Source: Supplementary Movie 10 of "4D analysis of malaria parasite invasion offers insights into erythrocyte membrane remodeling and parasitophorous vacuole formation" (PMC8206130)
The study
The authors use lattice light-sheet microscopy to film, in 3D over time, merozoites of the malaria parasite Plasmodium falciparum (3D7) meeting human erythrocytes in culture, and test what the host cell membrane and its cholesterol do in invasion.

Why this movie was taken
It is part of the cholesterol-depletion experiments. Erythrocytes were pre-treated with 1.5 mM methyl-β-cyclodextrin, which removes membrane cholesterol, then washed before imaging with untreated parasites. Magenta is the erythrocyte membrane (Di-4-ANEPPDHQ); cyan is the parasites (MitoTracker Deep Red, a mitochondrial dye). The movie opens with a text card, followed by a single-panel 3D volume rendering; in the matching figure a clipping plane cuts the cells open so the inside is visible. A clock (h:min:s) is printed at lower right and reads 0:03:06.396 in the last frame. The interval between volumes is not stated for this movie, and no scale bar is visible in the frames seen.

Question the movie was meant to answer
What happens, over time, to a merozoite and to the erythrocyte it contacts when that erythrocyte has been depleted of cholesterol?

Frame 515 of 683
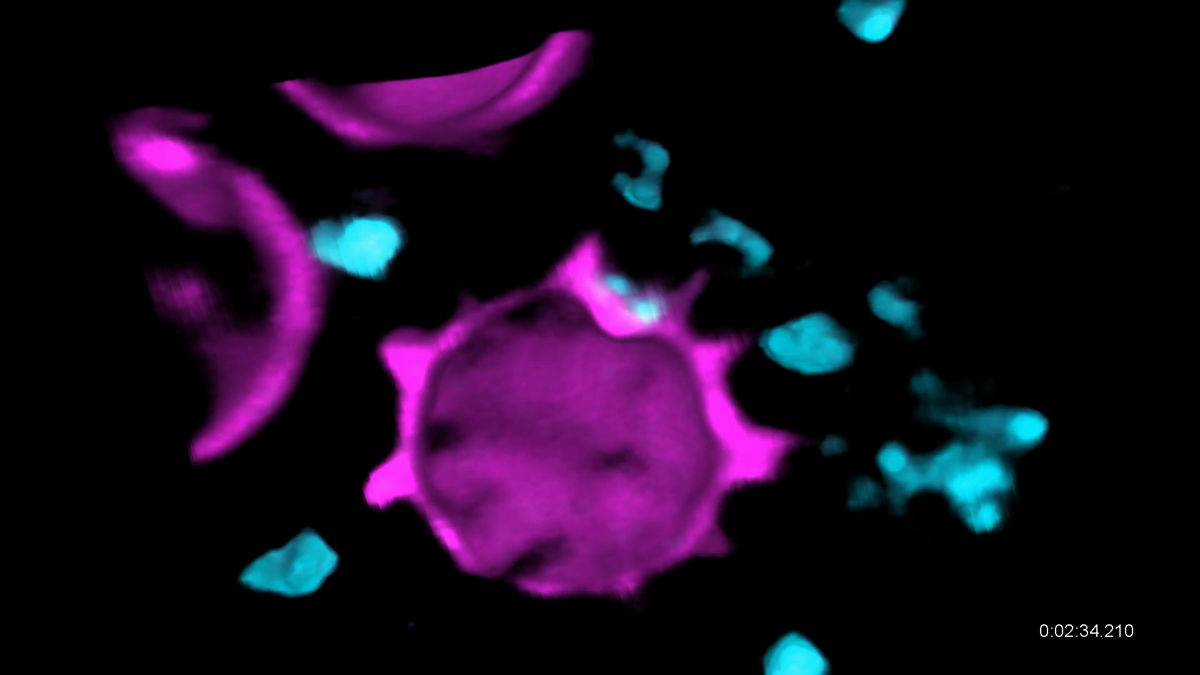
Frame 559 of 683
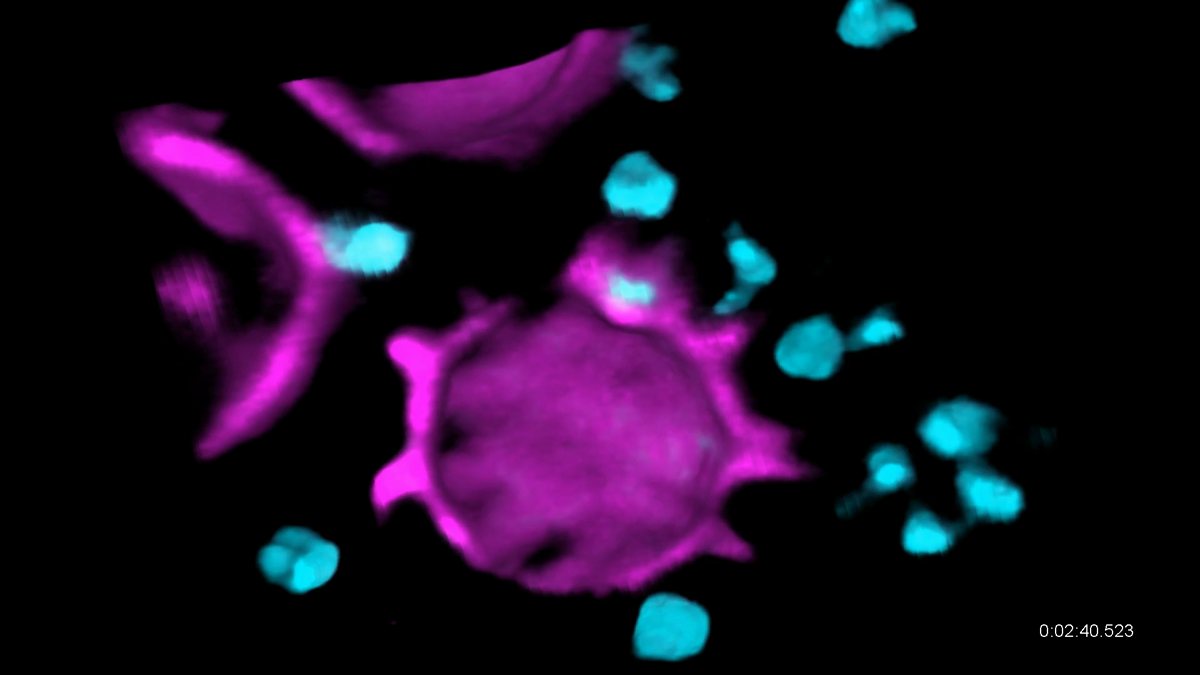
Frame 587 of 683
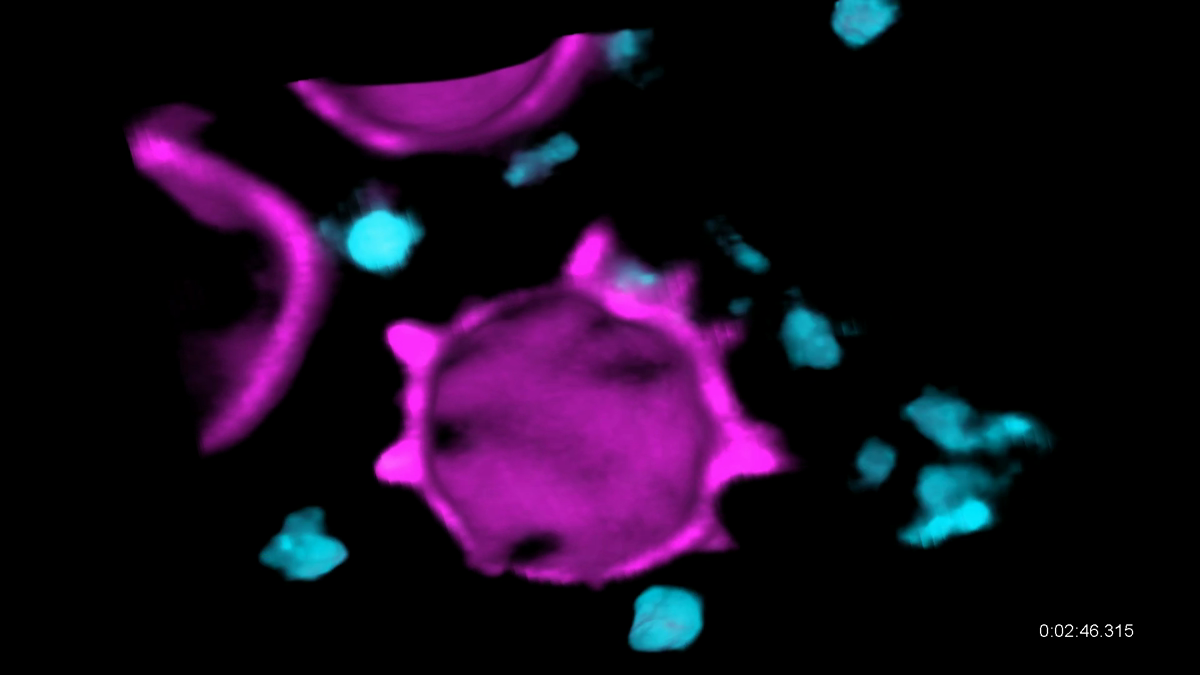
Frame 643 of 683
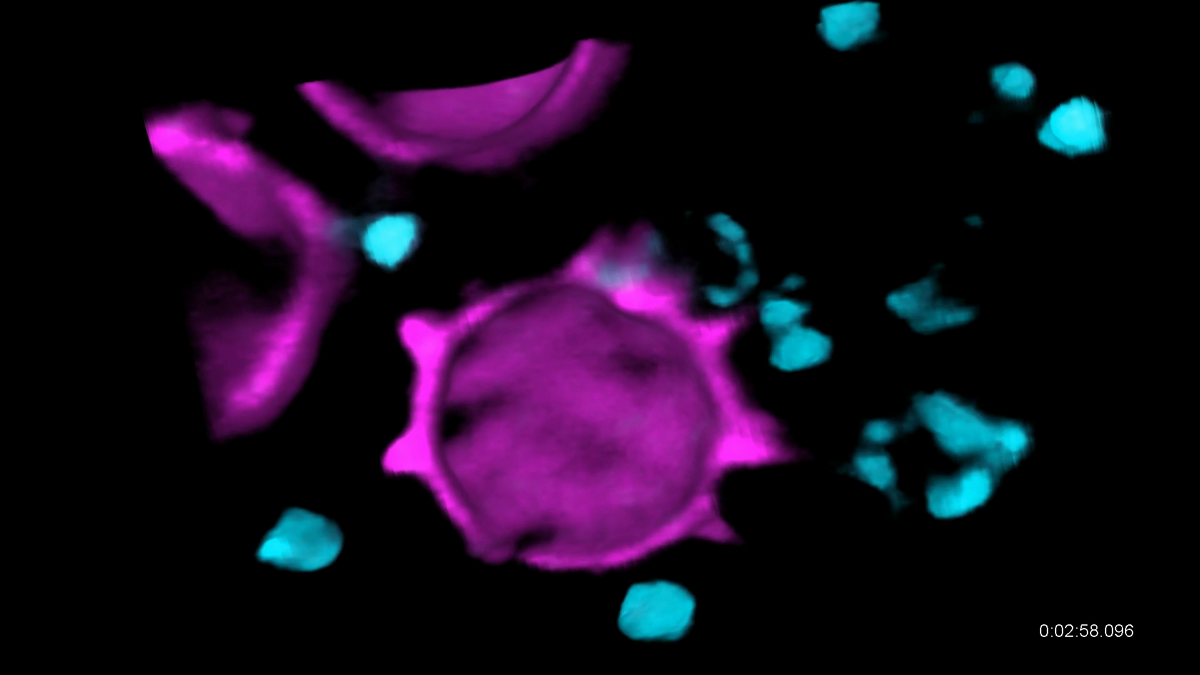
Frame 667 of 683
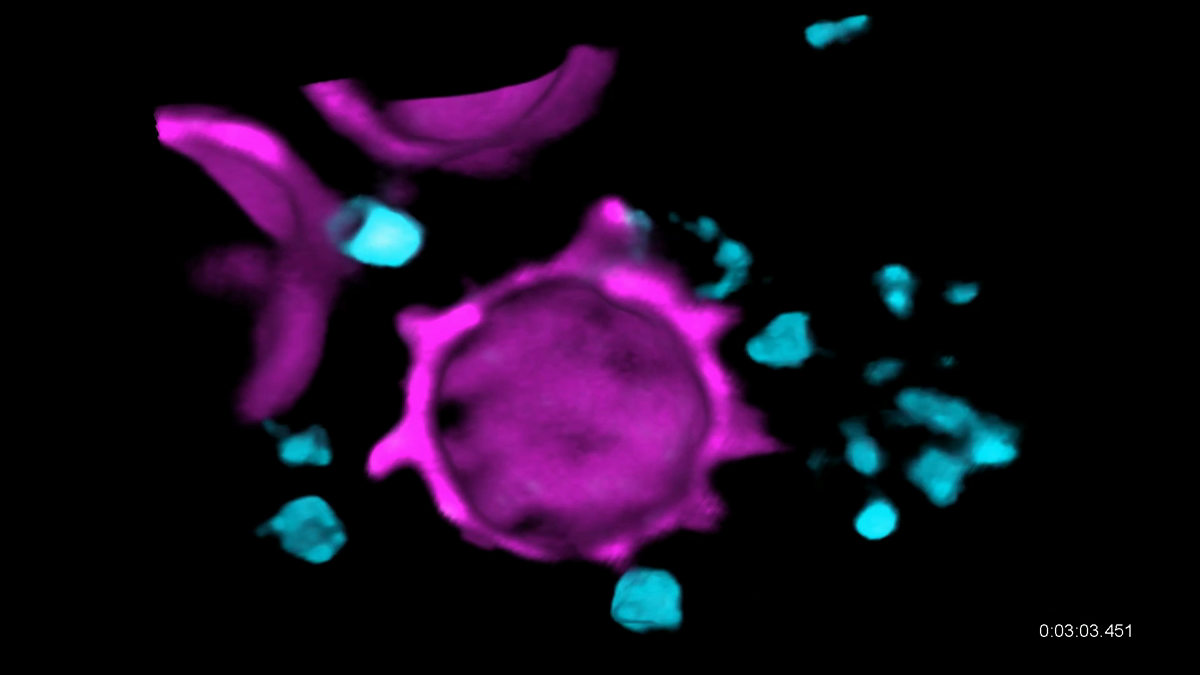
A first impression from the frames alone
Membrane dome around the exiting parasite: ejection as a membrane-wrapped bud?. Frames: after the inner compartment has gone, Di-4-ANEPPDHQ signal bulges beyond the cell contour and surrounds the MitoTracker spot at 545, 559, 564 and 583, where at 515-525 there was a shallow cup. It clears at 587 and haze recurs near 643. Inference: the vacuole may evert with its membrane still around the parasite, forming an outward bud rather than letting a naked parasite slip out. This would be a different mode of exit from simple reversal through an open neck. Spicules in front of or behind the cut could mimic it.

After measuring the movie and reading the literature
Membrane briefly covers an ejected malaria parasite
In one filmed ejection, after a malaria parasite was pushed back out of a cholesterol-depleted red blood cell into a cup-shaped pocket, red-cell membrane signal closed over it for a few image volumes and then partly opened, but this single cut-away view cannot show whether the parasite was truly wrapped.

Limits first: this is one ejection in one cell, seen in one cut-away rendering. Whether the parasite was enclosed needs orthogonal sections, which a rendered movie cannot give.

A merozoite that entered a cholesterol-depleted erythrocyte is pushed back out after the cell turns spiky. The first reader saw membrane dye bulge over it at frames 545-583 and asked whether it leaves as a membrane-wrapped bud.

The bulge is real but less clear-cut than described. The window holds eight separate volumes. The gap between the flanking spicules is 42-50 px deep in the three volumes before narrowing, 12-16 px in the next six, 1-5 px in four, then 22-23 px. So the outline closes in four of eight volumes. As a control, five other spicule gaps on the same cell never closed this far in 53 volumes at the same threshold. Chance overlap of spikes is therefore not common, though two of them did close at times at a higher threshold. Against a single clean episode, signal begins rising earlier, and the pocket closes again at volumes 103-104 and 111. A second measure, membrane signal just outside the parasite, did not separate the window from neighbouring volumes.

The order of events leans against an everted bud. In three of three volumes just before, the gap is open, and it reopens afterwards. Volume 83, however, already shows some membrane around the parasite, and the bright spot at the rim in volumes 85-86 may partly be another object. No shed vesicle was noticed. I therefore leave the bud at about 20% and call the interpretation undecided.

My best account is a cup whose lip and neighbouring spicules either overlap in depth or partly fold over an extruded parasite. The control makes real local membrane as likely as mere overlap. A free merozoite touching the dome tip at 571-575 is a further possible cause.

Figure 5e appears to show the same event; its last panel has the parasite in an open notch. By-eye matching puts its last two panels on either side of the closed volumes, so it does not test them.

Ejection itself is published. The nearest paper opened, PMC7644091, describes merozoites expelled after echinocytosis through the same pore and usually staying attached. The source paper reports tethers sometimes wrapping parasites under R1 peptide. What is left as new is the short cover over one ejected parasite. No link to cholesterol is shown: neither other movie viewed contained an ejection.

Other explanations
Membrane-wrapped evaginating bud (first reader), about 20%. FOR: membrane on both sides of the MitoTracker spot, closed outline in 4 of 8 volumes, closure specific to the pocket, signal around the parasite at volume 83. AGAINST: open gap in 3 of 3 volumes 84-86 and again at 97-98; no shed vesicle noticed; MitoTracker-like signal stays in the pocket, though its identity late in the movie is not proven. Untested: closed contour in other planes. 
Membrane drawn out by a visiting free merozoite or a tether, about 8%. FOR: a free merozoite nears the dome at 545-565 and meets its tip at 571-575, within the closed period; R1-treated cells form external tethers 'sometimes wrapping the parasite'. AGAINST: the lobe is already there at 535; Movie 7 tethers seen are thin strands. 
Pure bleed-through or display artefact, about 2%. AGAINST: low red on free merozoites and persistence over separate volumes. Saturation in the cup prevents thickness measurement.

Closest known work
PMC7644091 (opened, passages; nearest paper outside the source): P. falciparum 'Type B failure', merozoite ejected after echinocytosis through the same invasion pore and typically staying attached, linked to failed resealing. Same: timing, route, attachment. Differs: no cholesterol depletion; no membrane cover in the passages read. 
PMC8206130 (source, opened, passages): same ejection; external tethers wrapping uninvaded parasites under R1. Differs: cover over an ejected parasite not described in passages read. 
PMC7723409 (opened, passages): SUB2-null merozoites, sealing defect with lysis, sometimes ejection. Differs: parasite mutant, host lysis. 
PMC8865471 (listing only, not opened): reduced erythrocyte cholesterol. 
Left as new: only the short-lived membrane cover over one ejected parasite.

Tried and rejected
Magenta area outside a fitted circle: did not separate the dome from other volumes. Lid signal around the tracked cyan peak: did not isolate the window and jumped to free merozoites (volumes 64, 82, 94, 110, 111). Contour closure with control gaps is the measure kept; it made chance overlap less likely and also showed later recurrences. The printed clock was not used: it reads 0:02:09.599 at both frame 369 and 389 in the supplied sheets. Figure matching was by eye. Literature searches listed no membrane-wrapped expelled merozoite; they cover titles and abstracts only.

